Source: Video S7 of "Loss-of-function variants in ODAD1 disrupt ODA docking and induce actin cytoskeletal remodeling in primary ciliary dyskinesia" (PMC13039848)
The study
The authors study patients with primary ciliary dyskinesia, an inherited disorder of motile cilia, who carry variants in ODAD1. This gene encodes part of the complex that attaches outer dynein arms, the motors that drive ciliary beating, to the ciliary microtubules. They examine freshly collected nasal cells and cultures grown from them.

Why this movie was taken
It is one of a set of high-speed recordings of fresh nasal epithelial cells, one from a healthy control (Video S1) and the others from individual patients. This patient, PCD-7, is homozygous for the splice-site variant c.-41-2A>C. Cells were collected by nasal brushing, suspended in M199 medium and filmed within 3 h at 37 °C. No drug treatment or fluorescent marker: greyscale transmitted light (the methods state DIC), 60× oil objective, single panel. The methods give 255 frames per second for acquisition; whether the file keeps every frame is not stated, and no clock is printed. Mucus and debris may be present. Scale bar 20 µm.

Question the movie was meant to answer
Do the cilia on this patient's nasal cells move, and if so, with what pattern and how fast?

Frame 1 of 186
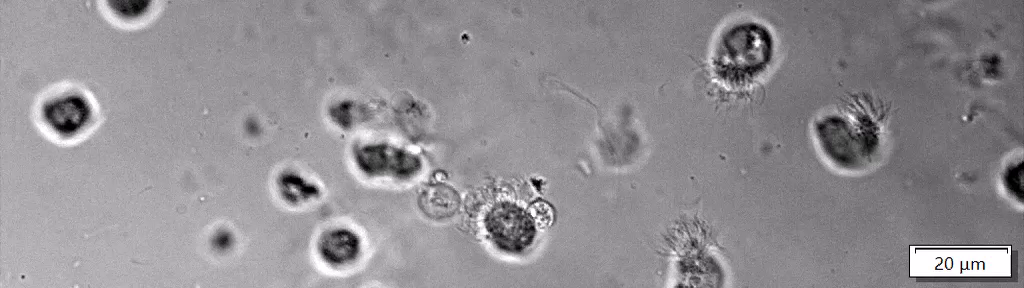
Single ciliated cells brushed from the nasal lining still carry their cilia, so the axonemal machinery can be tested in isolation. In a healthy airway, each multiciliated cell bears a couple of hundred cilia about 6-7 µm long, which beat together at roughly 10 Hz or more at body temperature to drive mucus. Dynein arms slide neighbouring microtubule doublets past one another, and the axoneme converts that sliding into bending. The outer arms supply most of the power and set beat frequency, while the inner arms shape the bend. ODAD1 belongs to the complex that docks outer arms on the doublets; without it, cilia can form but typically lack these motors. This patient's variant hits a splice acceptor upstream of the start codon, so it probably reduces correct transcript, leaving open how much function remains.

At least four cells here have rounded up after losing their neighbours, yet keep well-grown tufts on one side, so ciliogenesis and apical polarity have persisted. The cilia splay at varied angles instead of leaning as one sheet, but a single instant cannot separate immobility from mid-beat. The pale, swollen body touching the central ciliated cell is probably a damaged cell or large bleb; the bare round cells may be leukocytes or other epithelial cells.

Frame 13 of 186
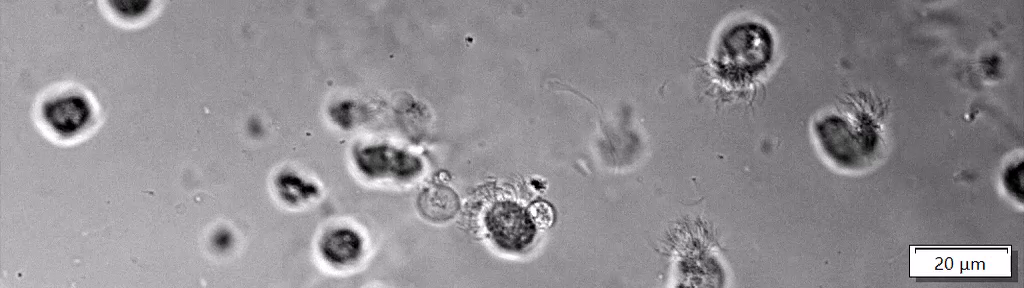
The central cell's cilia shift while the other tufts barely move, so some of its axonemes probably retain dynein-driven sliding. Its fringe changes from bunched, rounded outlines to separate curved strands, and the debris beside it is drawn in by about 0.8 µm by frame 7 and is back by frame 13. The cell body rocks too, by about 0.2 µm, so part of the strand movement is carried by the whole cell. The two ciliated cells nearby and the one below hold their splayed arrangement, with small changes at a few tips.

Consecutive frames of those quiet tufts are almost identical, so no fast beat is hidden between them. The interval would be 47 ms if every frame was kept, but it is probably longer: suspended specks over 1 µm across step about 0.2 µm between frames, too far for Brownian motion in 4 ms. Near-stillness in those tufts fits too few outer arms, but injury during brushing could also silence cells. No beat frequency can be given.

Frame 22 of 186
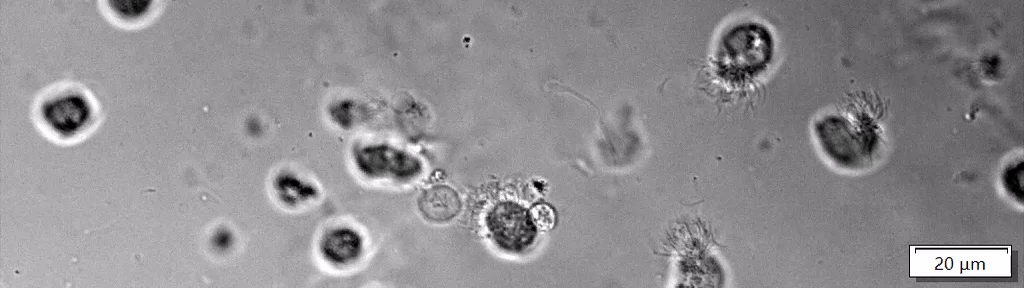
The central cell's cilia keep shifting while its neighbours' cilia stay nearly rigid, so residual motility probably differs from cell to cell within one sample. The curved strands of its fringe break up into short, speckled profiles, probably as the shafts tilt through the focal plane out of step; the cell margin and the pale body beside it stay sharp, arguing against a focus shift. The small vesicle on top of that pale body shifts by about 1 µm, and the vesicle on the ciliated cell moves slightly the other way. The pale body itself is pushed out and drawn back in by almost 1 µm, and the debris moves outward by about half a micron. The tuft probably pushes them through contact or local fluid flow, though slight rolling of the cell also contributes.

In the nearest well-focused tuft, individual cilia keep their shapes and spacing, with only slight tip changes. The true duration is uncertain, so slow beating there is not excluded. Uneven outer-arm retention could explain the contrast, but so could unequal brushing injury.

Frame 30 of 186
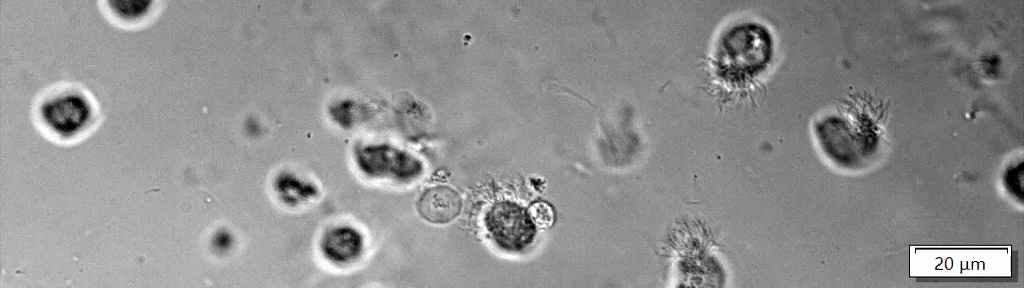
The quiet tufts have now passed a whole healthy beat period without a stroke, so their axonemes are close to immotile, or at best bending slowly with tiny amplitude. At least about 114 ms has elapsed since the start, longer than one 10 Hz cycle and more if frames were skipped, yet the cilia on the two ciliated cells nearby stay splayed, with small changes at their tips. Tiny particles suspended beside one of these tufts shift by less than about a micron, more like Brownian motion than ciliary pumping.

The central cell remains the exception: the speckled profiles of its fringe resolve again into curved strands, as expected if the shafts tilt back into the focal plane. The attached vesicle shifts about half a micron and the nearby debris almost 1 µm toward the pale body, whose small vesicle moves slightly toward them. Residual dynein force probably rocks these loads locally, without a coordinated sweep. A return to strands suggests recurring bending but does not establish a beat frequency.

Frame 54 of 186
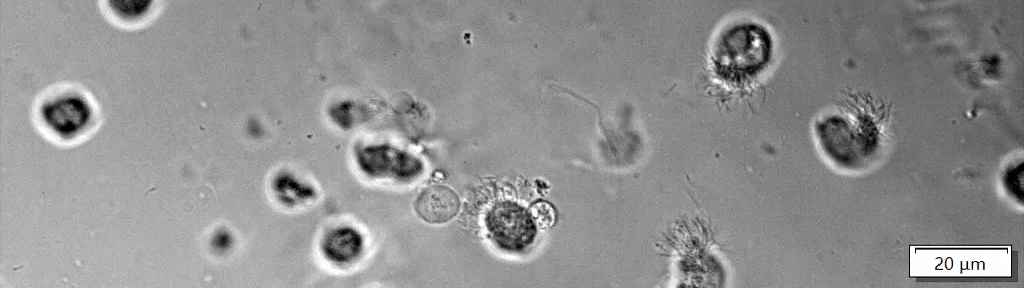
The central cell's loads now cycle in opposition: they swing outward, return, and swing outward again. The debris above the attached vesicle moves away from the tuft by about 1.2 µm by frames 36-40, returns by frame 44 and is out again at frame 52, while the pale body on the other side moves the opposite way across the field in step, by half a micron to almost 1 µm. Opposed motion argues against simple drift of the whole cell; the cilia are probably pushing on both sides at once.

The rocking repeats about every 14-16 frames, but this does not give a frequency in hertz, because the spacing between frames is unknown and probably several times the nominal 4 ms. The load cycle would then be slow, about 5 Hz or less, and it need not match the beat of single cilia. Weak, disordered bending therefore still fits this cell.

The well-focused neighbouring tuft stays splayed with only slight tip changes. Nearby specks creep by about half a micron without an evident pumped current, so the cell-to-cell contrast persists.

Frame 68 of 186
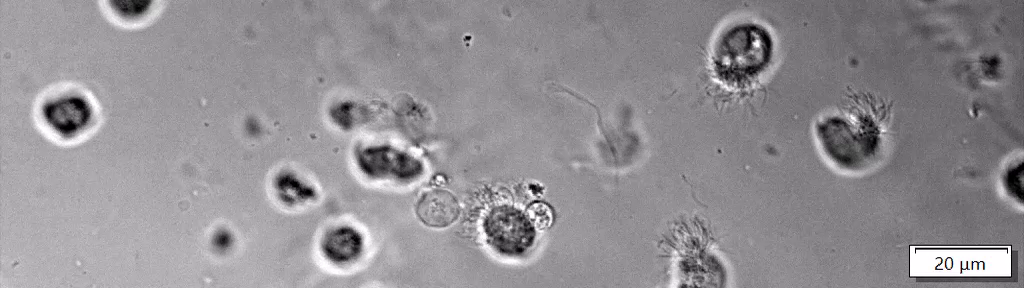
The central cell suddenly lurches away from its ciliated side, so the force on it is larger and less regular than the rocking implied. First the debris beside the tuft is drawn in by about 1.7 µm by frame 60, then recovers roughly half that distance, while the pale body swings toward the tuft and out again. Poorly synchronised cilia would probably give such uneven net forces.

The cell edges forward by about 0.3 µm, then between frames 65 and 68 shifts back by 1 µm, and the pale body goes with it by about 1.3 µm while the surrounding cells hold position. That is too abrupt for diffusion of a body this large, but the cause is not visible. A cell detached from its epithelium can be pushed by the reaction to its own cilia; a tether giving way or a local current could do the same. Some load and strand motion is therefore passive, and my case against whole-cell movement was too strong.

The other in-focus tufts remain splayed with only small tip changes, so near-immobility persists there.

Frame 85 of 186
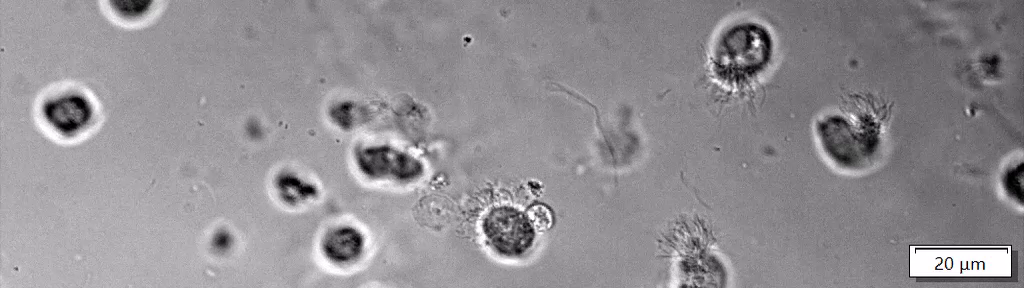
The central cell's tuft keeps moving its loads without a common sweep: individual strands change position, and the debris beside them is drawn in by about half a micron by frame 72, pushed out by frame 76, and drawn in again by frame 83. The pale body is pulled toward the tuft until about frame 74, then moves outward by roughly 1.2 µm by frame 84.

The pale body loses its smooth margin from about frame 82 and looks granular and broken, yet keeps its size and central granules. Rupture would probably spill contents or shrink it, so it has probably tipped or moved out of focus; the small vesicle on it turns speckled at the same time, which suggests they moved together. A slight focus change could add to this, since the debris and some distant cells also alter their texture; fringe texture alone is therefore weaker evidence of bending than the movement of the loads.

The quiet tufts remain splayed, with small tip changes. They have now gone at least about 0.33 s, over three healthy 10 Hz cycles, without an obvious stroke, strengthening the case for near-immobility there.

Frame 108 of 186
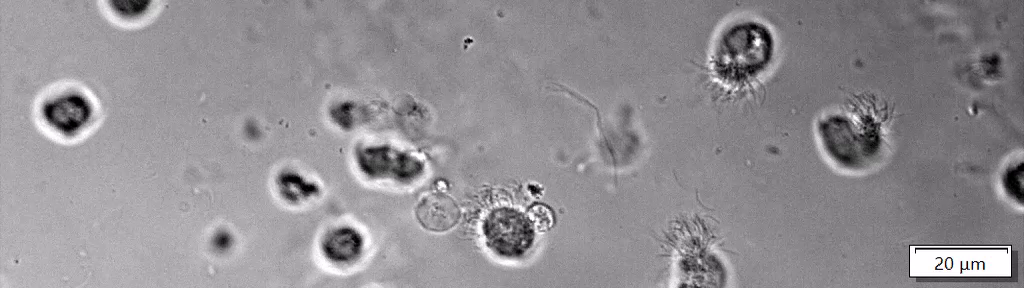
The pale body beside the ciliated cell is still enclosed, since its smooth margin returns by frame 89 and lasts to the end, with its size unchanged. The broken look at frame 85 was therefore a brief tilt or focus change, not rupture. The body still rocks in and out by about half a micron.

The central cell's tuft keeps working on the debris, which is drawn in by about 1 µm by frame 94, is back out at frame 99, dips in and is out again at frame 105. The two outward positions lie about six frames apart, a shorter repeat than the earlier load swings. Between frames 106 and 108 the cell itself steps about 0.4 µm away from its ciliated side.

No shared current reaches the bare cells. One speck among them wanders about 2 µm and changes direction, while a nearby pair barely moves, as expected of Brownian motion rather than pumping. That is a large distance for a nominal 90 ms, so frames have probably been skipped and absolute rates remain unknown.

The quiet tufts keep their splayed arrangement with small tip changes, so near-immobility persists.

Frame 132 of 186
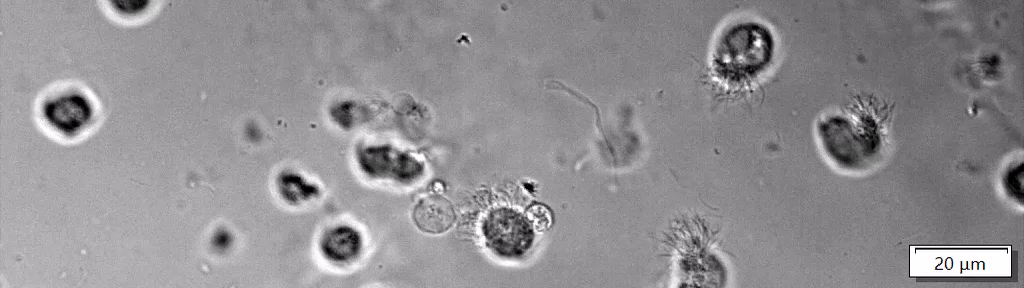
The central cell's tuft rocks its debris repeatedly through this interval rather than pausing. The debris swings in and out by about 0.5-0.7 µm, reaching the tuft side near frames 110, 116 and 122, then makes a larger inward swing of more than 1 µm between frames 125 and 132. The spacing of about six frames resembles the short repeat seen just before, and probably reflects recurring ciliary bending or rocking of the cell driven by it. It cannot be a true beat rate at the nominal frame interval, since six frames would mean about 40 Hz, far too fast for a human airway cilium; skipped frames would make it much slower.

The pale body slides by almost 1 µm up to frame 120 while the cell nearly holds its place, then is pushed outward by about 0.7 µm between frames 128 and 132. The debris moves the same way at that moment, unlike the opposed movements seen earlier, so a lateral push by many cilia or a slight roll is likely.

Near the bare cells, one suspended speck sharpens while another fades and a pair turns slightly, as expected of Brownian motion through focus. The other tufts remain splayed with slight tip changes, extending their near-immobility.

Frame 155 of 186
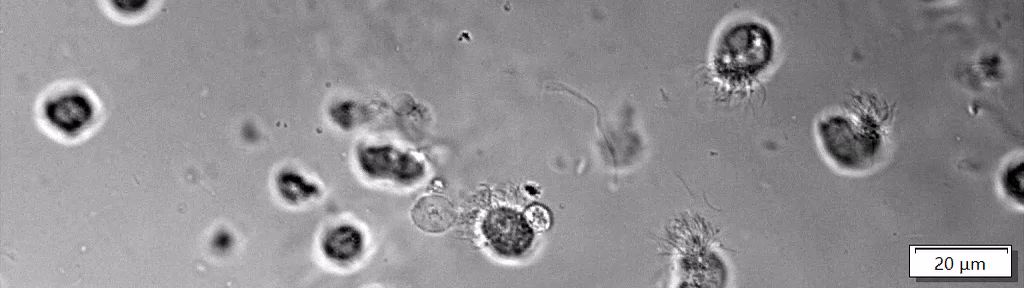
The central cell's tuft is still moving its loads, and the large inward swing at frame 132 was brief. The debris moves back out by about 1.5 µm by frame 138, is drawn in again by frames 141-146, moves out at frame 149 and in once more by frame 153. Successive swings differ in size and spacing, so cilia that are poorly synchronised, or a cell that rocks irregularly as they push, explain it better than a steady beat; with the frame interval unknown, no rate follows. The pale body recovers about 0.6 µm toward the tuft by frames 150-152, then starts outward again. The fringe strands bunch and change curvature, though some of this moves with the cell.

The other tufts keep their splayed shapes with only slight tip changes, now at least about 0.6 s after the start. Beside the bare cells, one speck wanders about 1.5 µm while the nearby pair mostly jiggles in place, again Brownian motion rather than pumped flow. Residual movement here therefore shifts what touches the cilia without driving wider transport.

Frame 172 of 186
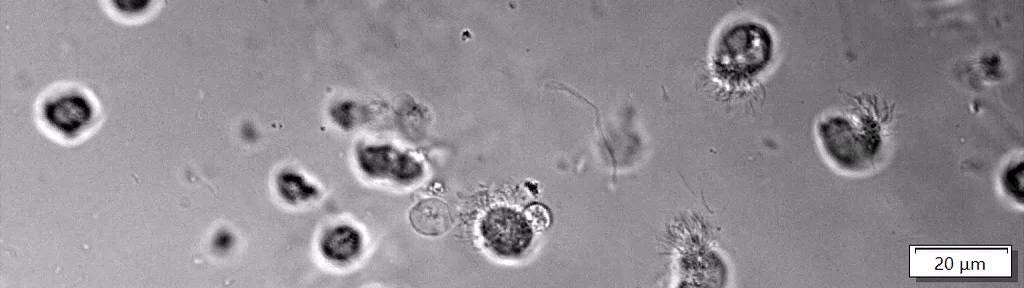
The central cell's tuft rocks both of its loads, which now move across the field largely together. The pale body is pushed outward by frame 159, drifts back by 163, moves outward by about 0.9 µm by 167 and recovers about a third of that by 172. The debris on the other side moves just as far, about 1.1 µm: it comes in toward the tuft near frame 160, goes out by 165 and comes in again by 170. Pale body out while debris comes in means both shift the same way, as a lateral push by many cilia or a rocking of the loose cluster would produce.

The repeats about eight to ten frames apart would mean some 25-30 Hz if every frame was kept, implausibly fast for a human airway cilium, so frames are almost certainly missing and load motion here cannot supply a beat frequency.

Near the bare cells, the single speck drifts about 0.7 µm one way while the nearby pair drifts almost 1 µm the opposite way, which argues against a shared ciliary current. The quiet tufts remain splayed with slight tip changes.

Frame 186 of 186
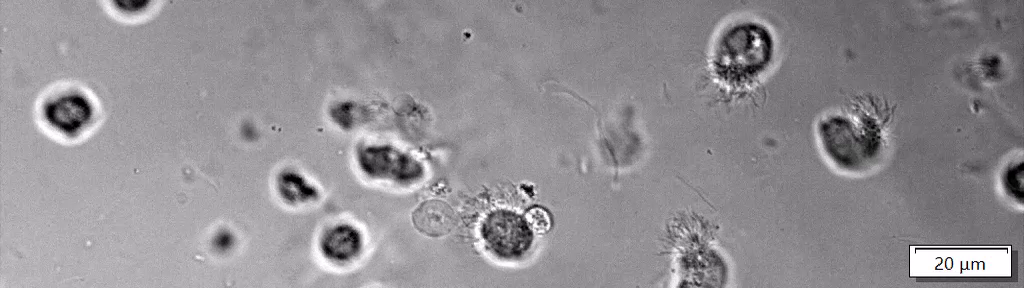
The central cell's tuft is still shifting as the recording ends, and both of its loads are now drawn inward. The pale body moves about 0.8 µm toward the tuft by frame 184, and the debris on the other side tumbles and comes in by more than 1 µm, then starts back. Between frames 174 and 176 the cell also steps about half a micron away from its ciliated side, taking the pale body with it, so the cluster still moves in jerks. The pale body is probably finishing its return from the push near frame 167, perhaps as cilia relax or through sticky mucus. The fringe shifts from specks to longer curved strands, without a common sweep.

The other tufts remain splayed, at least about 0.73 s from the start, some seven healthy 10 Hz cycles. This sample thus shows near-immotile cilia, with one cell whose tuft probably bends weakly and without coordination, at a rate the movie cannot supply. Too few outer arms would explain this, perhaps with leaky splicing sparing some ODAD1, but brushing injury cannot be excluded from these cells alone.

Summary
Motile cilia bend when dynein arms slide microtubule doublets. Outer arms supply most of the power, and ODAD1 helps dock them. These brushed cells have kept polarised, well-grown tufts, so ciliogenesis has largely survived.

Frames were probably skipped in this file: specks over 1 µm across step about 0.2 µm between frames, too far for Brownian motion in the nominal 4 ms. The nominal 0.73 s is therefore a minimum. By frame 30 (at least 0.11 s) the neighbouring tufts have made no stroke, and they still have not at frame 186. Their consecutive frames are almost identical, so no fast beat is hidden.

The central cell differs. Its fringe keeps changing and its loads rock by about 1 µm from frame 1 to 186. About half of the fringe change is movement of the whole cell; the rest still exceeds that in the quiet tufts. The debris and pale body move more per frame than free Brownian specks, despite their larger size, so something probably drives them, most likely weak, uncoordinated ciliary bending.

The pale body travels almost 4 µm and the central cell about 1.7 µm, while other cells stay nearly in place. Much of the cell's travel is in jerks, at frames 65-69 (1.4 µm), 106-108 and 174-176, away from its ciliated side.

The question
The movie answers this partly. Most tufts are immotile or nearly so: their splayed arrangement persists through frames 1, 30, 85, 132 and 186, with only small tip changes. The central cell probably has residual, low-amplitude, uncoordinated motion. No tuft shows a coordinated effective and recovery stroke. In the healthy control recording, an isolated ciliated cell repeats its pattern strongly and regularly; nothing here does. Cultured cells from this patient were almost still in their own recording, so brushing injury is unlikely to be the only reason.

How fast is not answered. The loads swing every 14-16 frames early on and often every 6-8 frames later, and a weak rhythm of six to seven frames appears in the fringe and the rocking cell. Read at 255 frames per second that rhythm would be about 40 Hz, which is implausible, so hertz values need the true frame interval.

Without ODAD1, outer arms fail to assemble and cilia are mostly immotile (PMC8835943), with stiff, dyskinetic beating in a few, as reported there from earlier patients. This movie resembles that pattern but cannot show its cause.

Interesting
First, ciliary activity appears to differ between cells sharing one genotype. Variable splicing could leave some cells more ODAD1; a milder splice variant in another patient kept coordinated beating at about 6 Hz (PMC8835943). Brushing injury, or simply a looser cell that rocks more, could also give the contrast. Confidence is moderate for the difference and low for its cause. Film cultured cells, then stain those same cells for ODAD1 and the outer-arm dynein DNAH5, with a viability dye.

Second, the central cell and pale body move in abrupt steps while other cells stay put. The largest, 1.4 µm in about four frames, is too abrupt for diffusion of a cell this size. Ciliary thrust, release of a sticky tether or a local current could drive it. Confidence is high for the movement and low for thrust. Track clusters before and after blocking dynein with a reversible inhibitor, alongside unciliated clusters.

Third, suspended specks wander independently, suggesting little pumped flow, and their steps point to skipped frames. Confidence is moderate, since particle size and viscosity are estimated. Check file timestamps, or track calibrated beads at known viscosity as an internal clock.

